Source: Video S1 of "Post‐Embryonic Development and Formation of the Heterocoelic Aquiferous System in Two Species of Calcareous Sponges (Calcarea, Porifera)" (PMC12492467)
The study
The authors collect adult sponges in Rio de Janeiro state, Brazil, let them release larvae in the laboratory, and follow larvae and juveniles by live microscopy and fixed material to describe metamorphosis and the development of the water-canal (aquiferous) system.

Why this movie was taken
It is part of the basic description of the larvae after release and before settlement. Two side-by-side panels show living amphiblastula larvae in seawater in Petri dishes: Sycettusa hastifera (left, tan background) and Paraleucilla magna (right, blue-grey background). The paper describes amphiblastulae as having ciliated cells at the anterior pole and granular cells at the posterior pole; these are not labelled here. No stain, marker or experimental treatment is mentioned; colours are not reporters. The caption says real time; no clock is printed, and many frames are repeats. The exact microscope is not stated for this movie. Scale bar 100 µm in each panel.

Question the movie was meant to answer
How do the free larvae of each species behave in the dish, and do the two species differ?

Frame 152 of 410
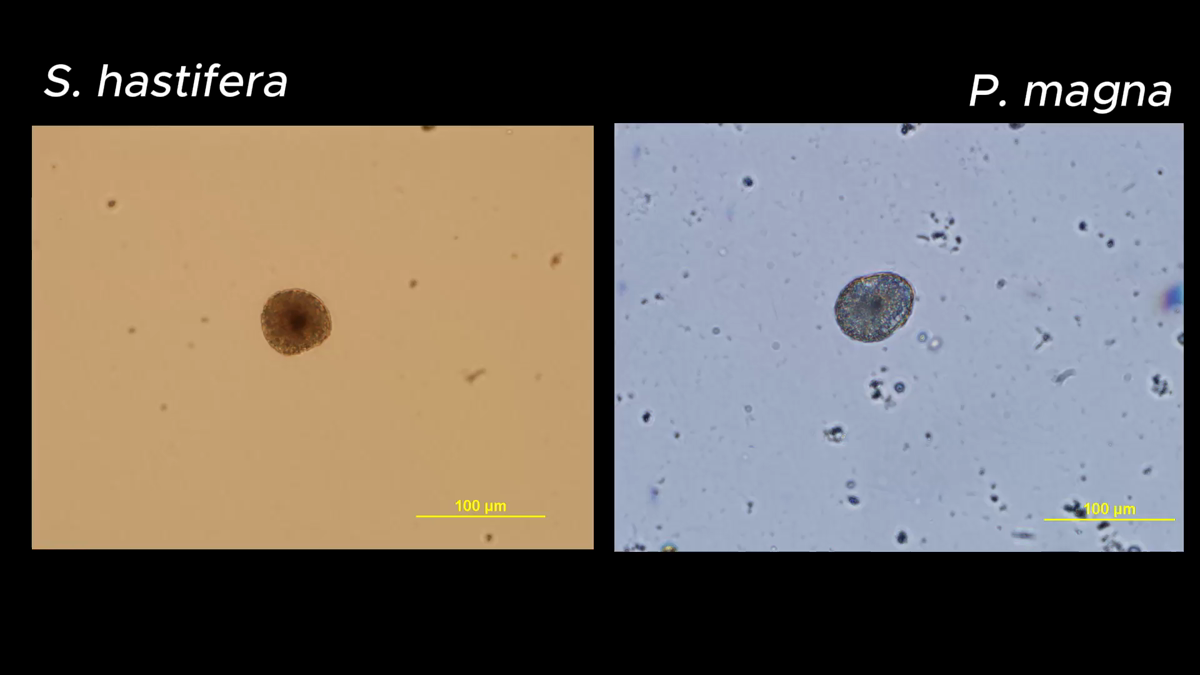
These are two calcareous sponge amphiblastulae, free larvae of roughly 55 to 65 µm that must move, and later settle, without nerves or muscle. In larvae of this type, flagellated cells at the anterior pole supply the thrust, their beating driving the body forward, usually while it rotates. The large granular posterior cells lack cilia and are thought to become the outer covering of the juvenile, while the ciliated cells move inward and give rise mainly to choanocytes, mesohyl cells and sclerocytes; these fates still need tracing with markers [PMC13336810]. The larva does not feed as far as is known, so it probably runs on maternal reserves, which limits how long it can search for a surface. The movie asks how each species uses this propulsion before settlement.

Both larvae are intact and compact, with no sign of flattening or spreading onto the dish, so neither shows metamorphosis. The *S. hastifera* larva is nearly round and the *P. magna* larva oval, which may reflect viewing angle as much as species. Each has a granular rim and a darker centre. Ciliated cells of amphiblastulae carry pigment inclusions at their inner ends, around a small cavity [PMC13336810], so the dark centre is probably where those ends meet, deepened by the longer light path through the middle. Cilia are not resolved and the two poles cannot be assigned with confidence from one view. A single frame cannot tell whether either larva is swimming, spinning in place or resting.

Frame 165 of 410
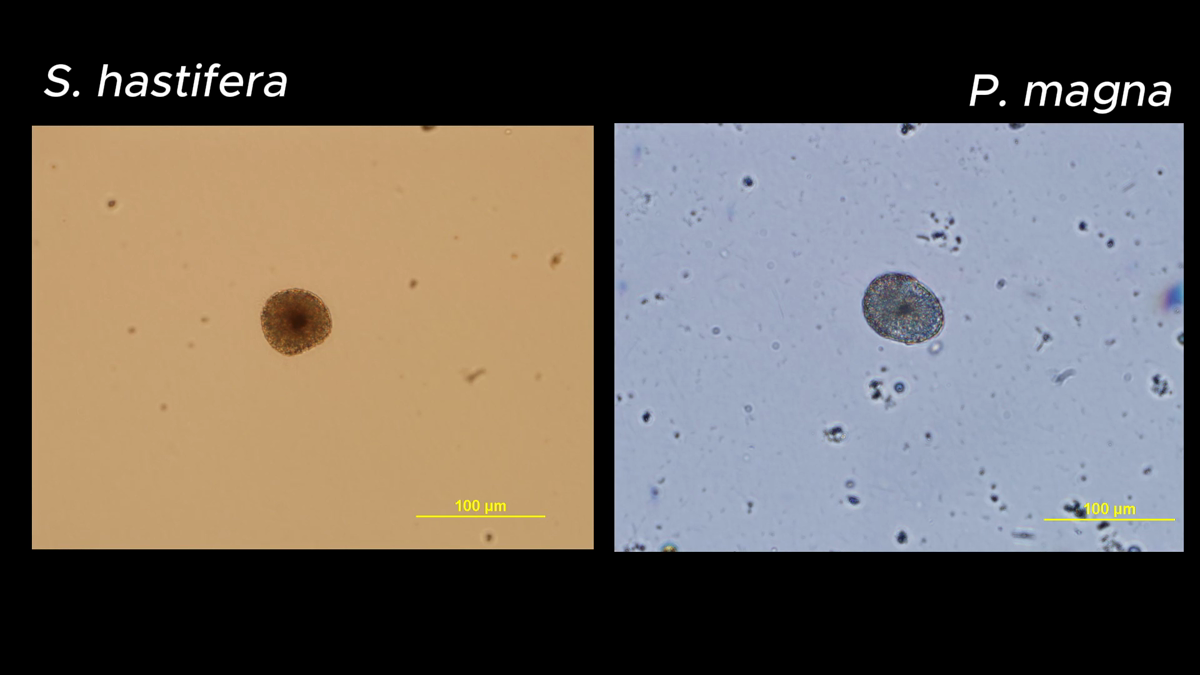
The *P. magna* larva is swimming and turning: it moves about 20 µm, roughly a third of its length, while its long axis swings through about 55°. The settled debris stays put, so the stage is not moving. A current could still carry a suspended larva past settled particles, but a suspended particle close beside the larva shifts only about 3 µm, so the water there is moving far too little to account for the travel. Steady travel combined with turning therefore fits propulsion by the flagellated cells. Slightly uneven thrust around the body, or drag from the nearby dish, would probably turn it this way without any steering by nerves. The oval outline persists through the turn and the body does not bend or contract, as expected of a larva without muscle.

The *S. hastifera* larva shows no resolvable travel or rotation. Its cilia may be idle, or beating without net thrust, or the larva may be held against the dish; repeated frames could also hide small movements. The two larvae differ over this interval, but one individual each cannot establish a species difference.

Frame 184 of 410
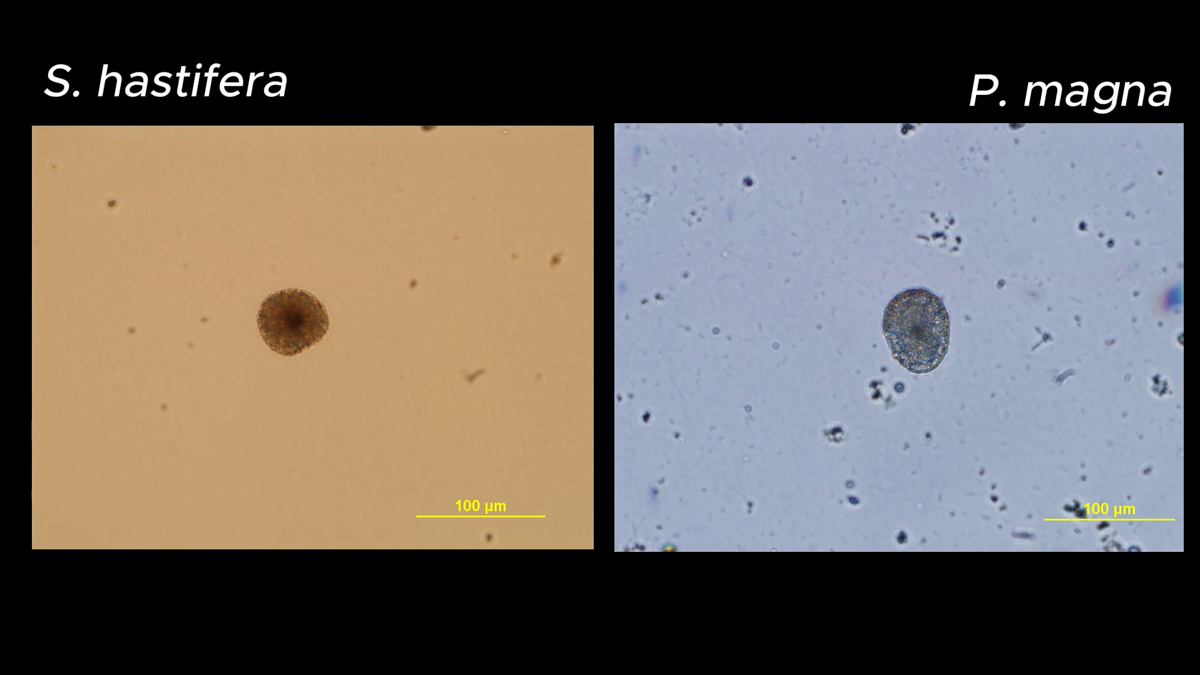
The *P. magna* larva is swimming along a curved path, with one end of its oval body leading. It travels roughly 20 µm while its long axis turns by about 55°, and its course bends the same way as the axis. This agreement between heading and travel strengthens the case for self-propulsion over drift. The leading end is probably the flagellated anterior pole, although the cilia are not resolved. A sustained imbalance in thrust across that cell field, or drag from the nearby dish, could produce the curve without a steering signal. The larva also overlies a small stationary particle without visibly slowing, so it does not appear attached there.

The *S. hastifera* larva looks unchanged for most of the interval, then shifts about 3 µm against still debris, with a slightly altered outline. It may therefore be moving weakly or rotating nearly in place, but repeated frames prevent a reliable speed comparison.

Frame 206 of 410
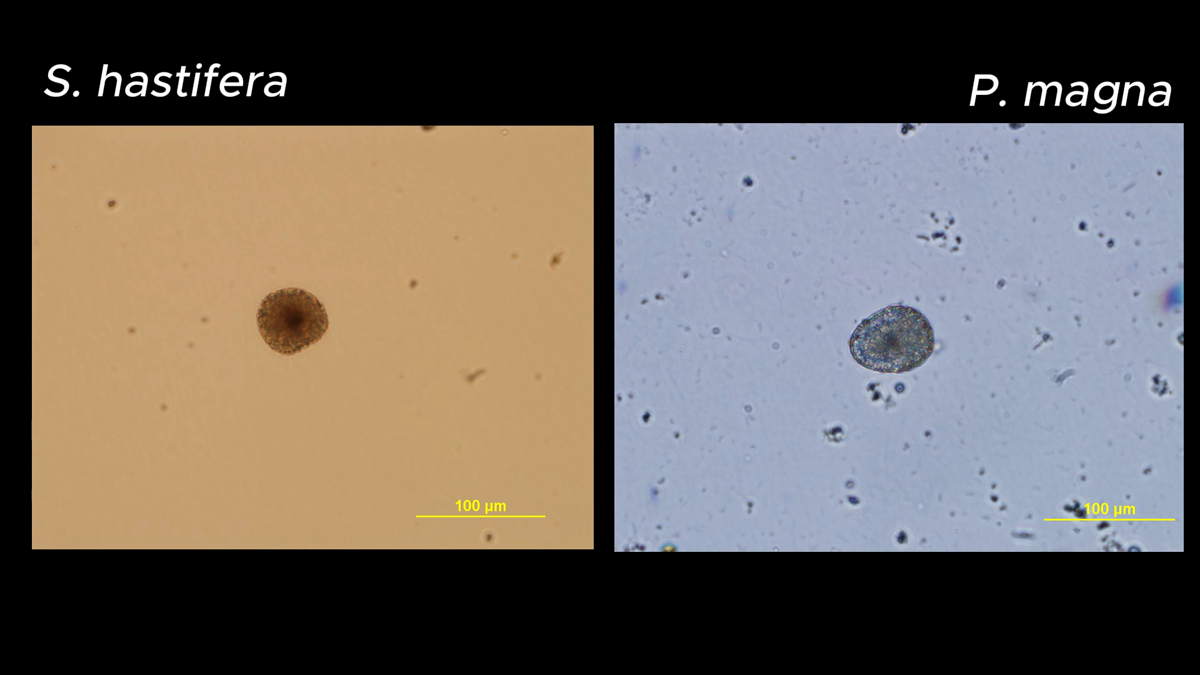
The *P. magna* larva keeps swimming in a curve, and the curve has tightened: its centre travels about 20 µm while its axis swings through roughly 80°, against about 55° for similar travel before. The slightly narrower end leads throughout, and the course bends to follow it. This supports thrust fixed to the body, with the narrower end probably the flagellated anterior pole. Passive drift could carry the larva sideways, but would not easily keep its heading matched to its path. Stronger beating on one side, or drag where the body skims the dish, could tighten the turn. Circling of this kind would keep the larva near one patch of surface, but nothing here shows that it is testing the substrate. Repeated frames make the apparent final burst of turning unreliable as a change in beat.

The *S. hastifera* larva shows no resolvable travel or rotation, so its earlier small shift has not developed into sustained swimming.

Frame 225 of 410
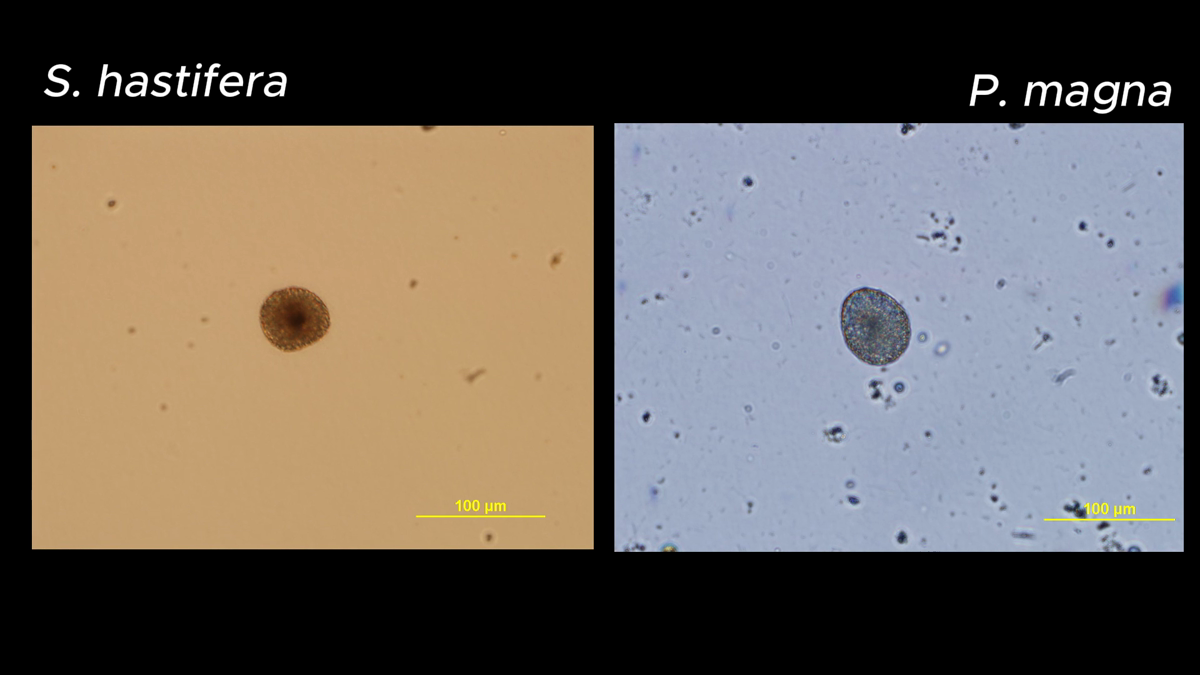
The *P. magna* larva continues swimming in the same tight loop with its narrower end foremost. Its centre moves about 18 µm while its axis turns roughly 70°, so speed and turning rate per frame are almost the same as in the previous interval, and the loop it traces is still smaller than its own body. Its path bends with its heading, which again suggests thrust fixed to the body rather than drift. Repeated turning in the same sense at a steady rate probably reflects a lasting asymmetry in flagellar force or drag from the dish, more than random reorientation, though a cue cannot be excluded. As the larva moves off, its trailing end uncovers small particles that stay in place, so it slides over this patch without sticking. The oval outline persists, with no sign of settlement.

The *S. hastifera* larva shifts about 2–3 µm and its outline alters slightly, as it did earlier. A second small shift weakly favours slow rotation or wobble over complete inactivity, but why it gains so little ground remains unclear.

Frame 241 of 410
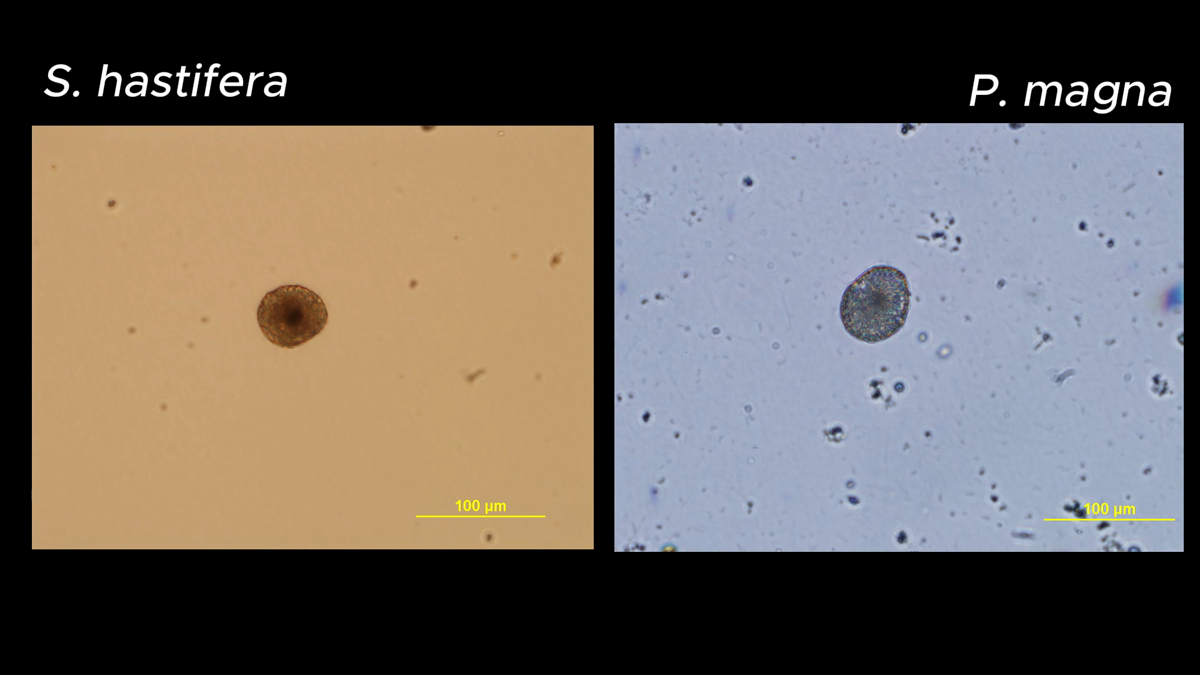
The *P. magna* larva keeps swimming and turning in the same sense at an unchanged rate. It travels about 17 µm while its axis swings roughly 60° over a slightly shorter interval, so both thrust and turning bias look steady. The same end leads, and its course follows the changing heading past stationary debris. The suspended particle beside it drifts only about 3 µm, in a different direction, so propulsion fits much better than drift. Across the movie so far, the turns add up to nearly a full circle, keeping the larva in a small area without evidence of attachment. Its outline is shorter and its leading end blunter than before, as if the body were pitched slightly out of the plane of view, so outline alone is a weak guide to the anterior pole.

The *S. hastifera* larva again moves only about 3 µm, and its rim becomes smoother and its outline slightly more oval. This third small shift further favours slow rotation or wobble over complete inactivity, though active beating remains unproven.

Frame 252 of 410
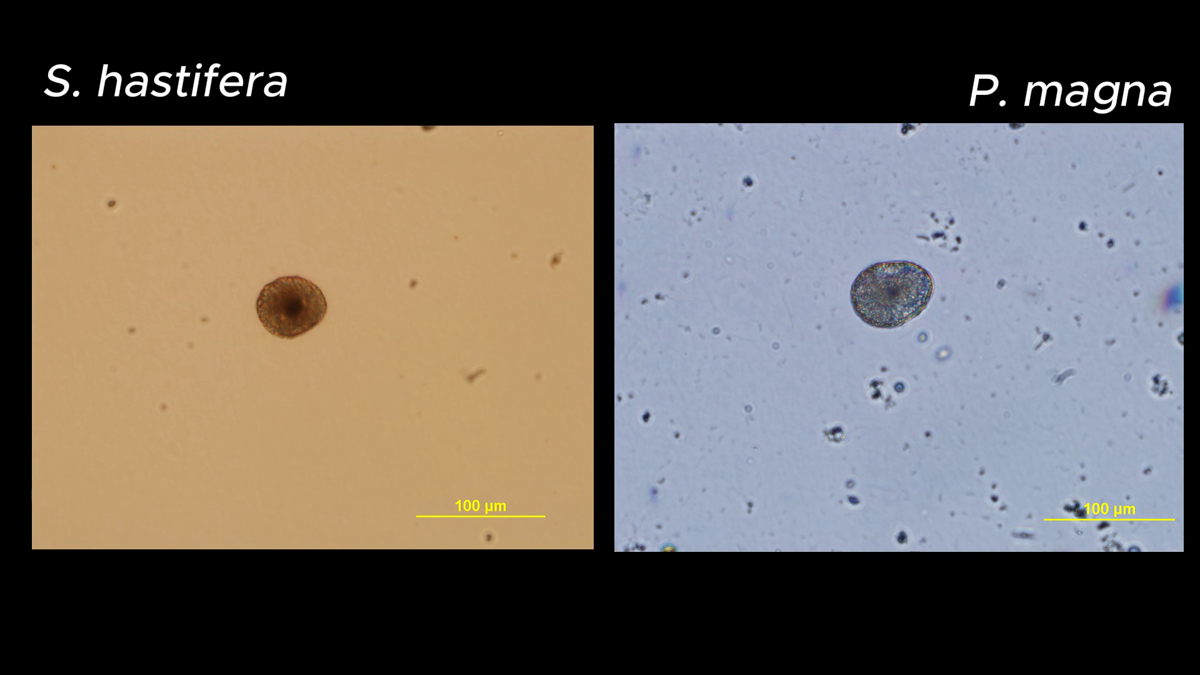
The *S. hastifera* larva now shows its clearest travel so far: it moves about 7 µm against still debris, in small steps in one direction. Such progressive movement makes firm attachment unlikely. Weak net flagellar thrust probably carries it, perhaps with much of the beating lost to rotation or wobble. A small particle suspended some 170 µm away drifts in a quite different direction, which argues against one current carrying both, although flow close to the larva could differ and no clear heading is visible.

The *P. magna* larva keeps swimming and turning in the same sense, moving about 14 µm while its axis swings through roughly 40°. It turns at the same rate as before but travels a little faster, so its loop widens slightly; turning torque seems steady while thrust varies. Its travel direction lies between its starting and final headings, as expected if thrust stays fixed to the body. Faint radial texture around its darker centre may reflect elongated cells arranged around the interior, although individual cells are not resolved. Both bodies remain compact, with no sign of settlement, and *P. magna* still covers more ground.

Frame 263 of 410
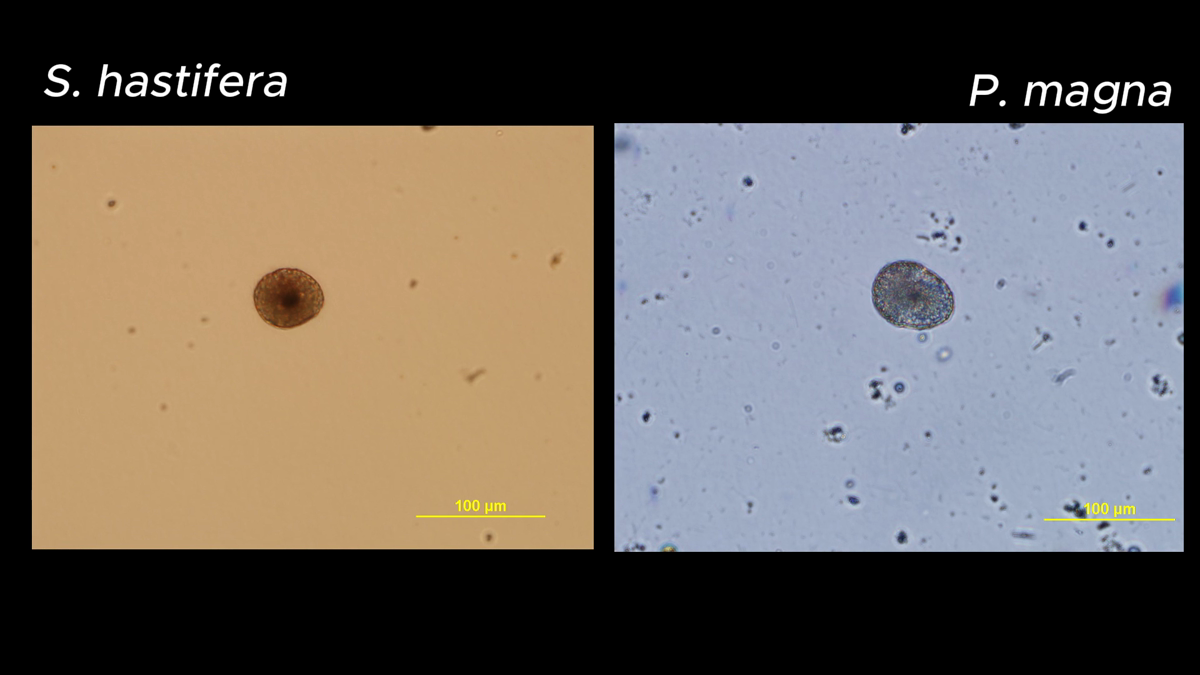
The *P. magna* larva keeps swimming along its curve: it travels about 16 µm while its axis turns roughly 40° in the same sense, and its course again falls between its starting and final headings. The turning bias therefore persists under nearly steady thrust. The two ends of the body differ, and the difference turns with it. The narrower leading half has a thin rim with a pale band beneath it and texture converging on the dark centre; the broader trailing half has a darker, rougher margin, and a slight step on the flank marks the change. This fits a layer of columnar ciliated cells in front and large granular cells behind, the arrangement described for amphiblastulae [PMC13336810], so the leading end is probably the anterior pole. Bright grains appear in both halves and cilia are not resolved, so the assignment is not certain.

The *S. hastifera* larva again gains about 7 µm in small steps as its oval outline tilts slightly. Continued travel favours weak swimming over being held to the dish; a distant suspended particle still drifts in a very different direction, which makes a shared current less likely.

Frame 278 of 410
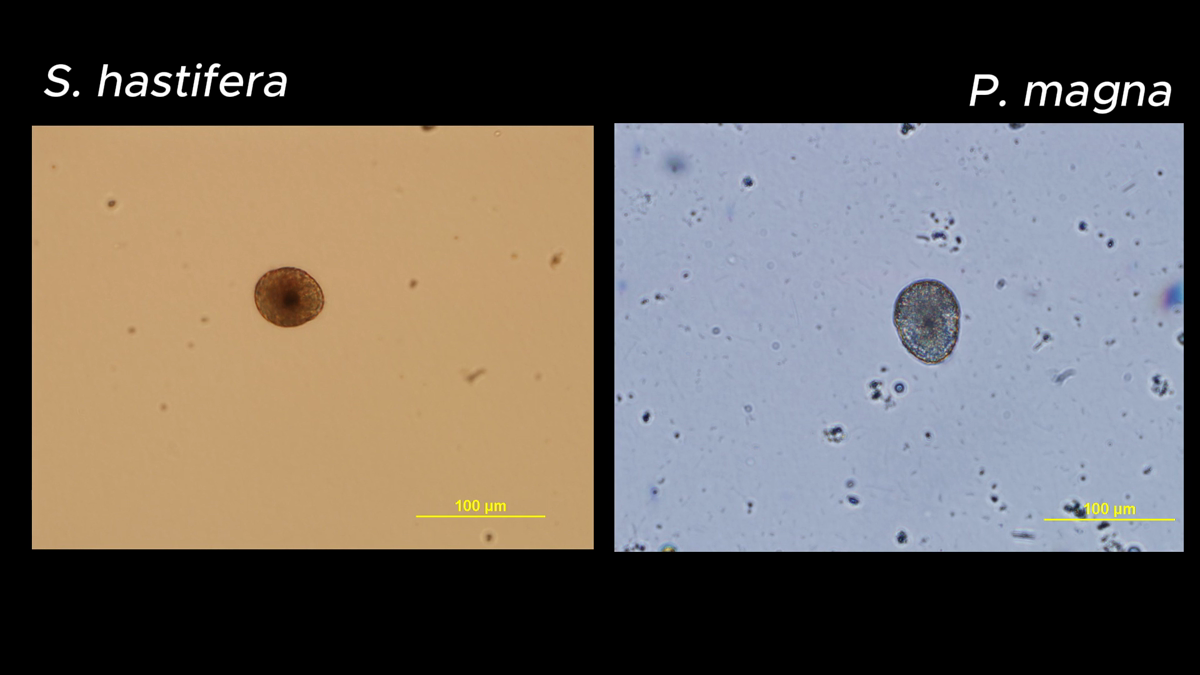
The *P. magna* larva keeps swimming in the same curve, advancing about 23 µm while its axis turns by nearly 60°. Allowing for the longer interval, its speed and turning rate are almost unchanged, so thrust and turning bias appear stable. Its path again lies between its starting and final headings, and it slides over small stationary particles without sticking. Its granules keep much the same arrangement as the body turns, so it is circling flat with little spin about its own long axis, as drag from a nearby surface might impose. The pale-banded, narrower half still leads and the dark-rimmed half follows, with a step on the flanks between them, in keeping with ciliated cells in front and granular cells behind.

A blurred particle at another depth drifts almost 50 µm, so still debris on the dish does not prove still water above, unless that particle swims itself. Its drift differs in direction from the larva's course, and the suspended particle beside the larva has moved far less and only slowly, so matched heading and path still favour flagellar propulsion.

The *S. hastifera* larva moves only about 1 µm, barely resolvable, so its recent progress has stalled; its weak movement is intermittent.

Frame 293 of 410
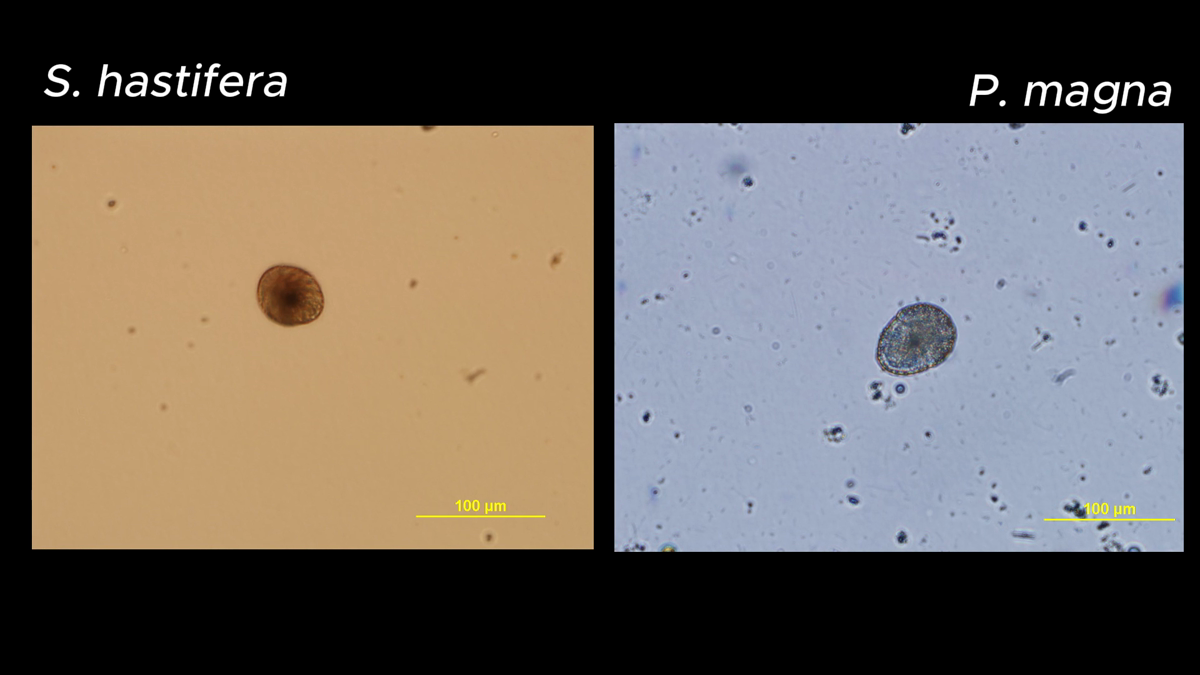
The *P. magna* larva keeps turning in its established sense as it swims, and the curve has tightened slightly: it travels about 17 µm while its axis swings through roughly 65°. Its course again falls between its starting and final headings. The blurred suspended particle drifts nearly 50 µm along a nearly straight path that points well over 90° away from the larva's course, so a shared current cannot explain the larva's travel, although flow may differ between depths. This further favours flagellar thrust. The pale band beneath the rim of the leading half is now very clear, and a notch stands on each flank where it meets the rougher trailing half. These notches are probably the ring where ciliated and granular cells meet, so the ciliated pole appears to lead. The leading end comes close to settled particles without evidence of attachment.

The *S. hastifera* larva shifts only 1–2 µm, yet its oval outline tilts by about 20°, and radial streaks become clearer toward one side, with coarser pale patches along the margin. These could be slender and granular cells respectively, coming into view as the body rolls, or streaks drawn by surface granules moving during the exposure. Rotation nearly in place therefore seems more likely than inactivity, with flagellar beating probably producing turning but little net travel.

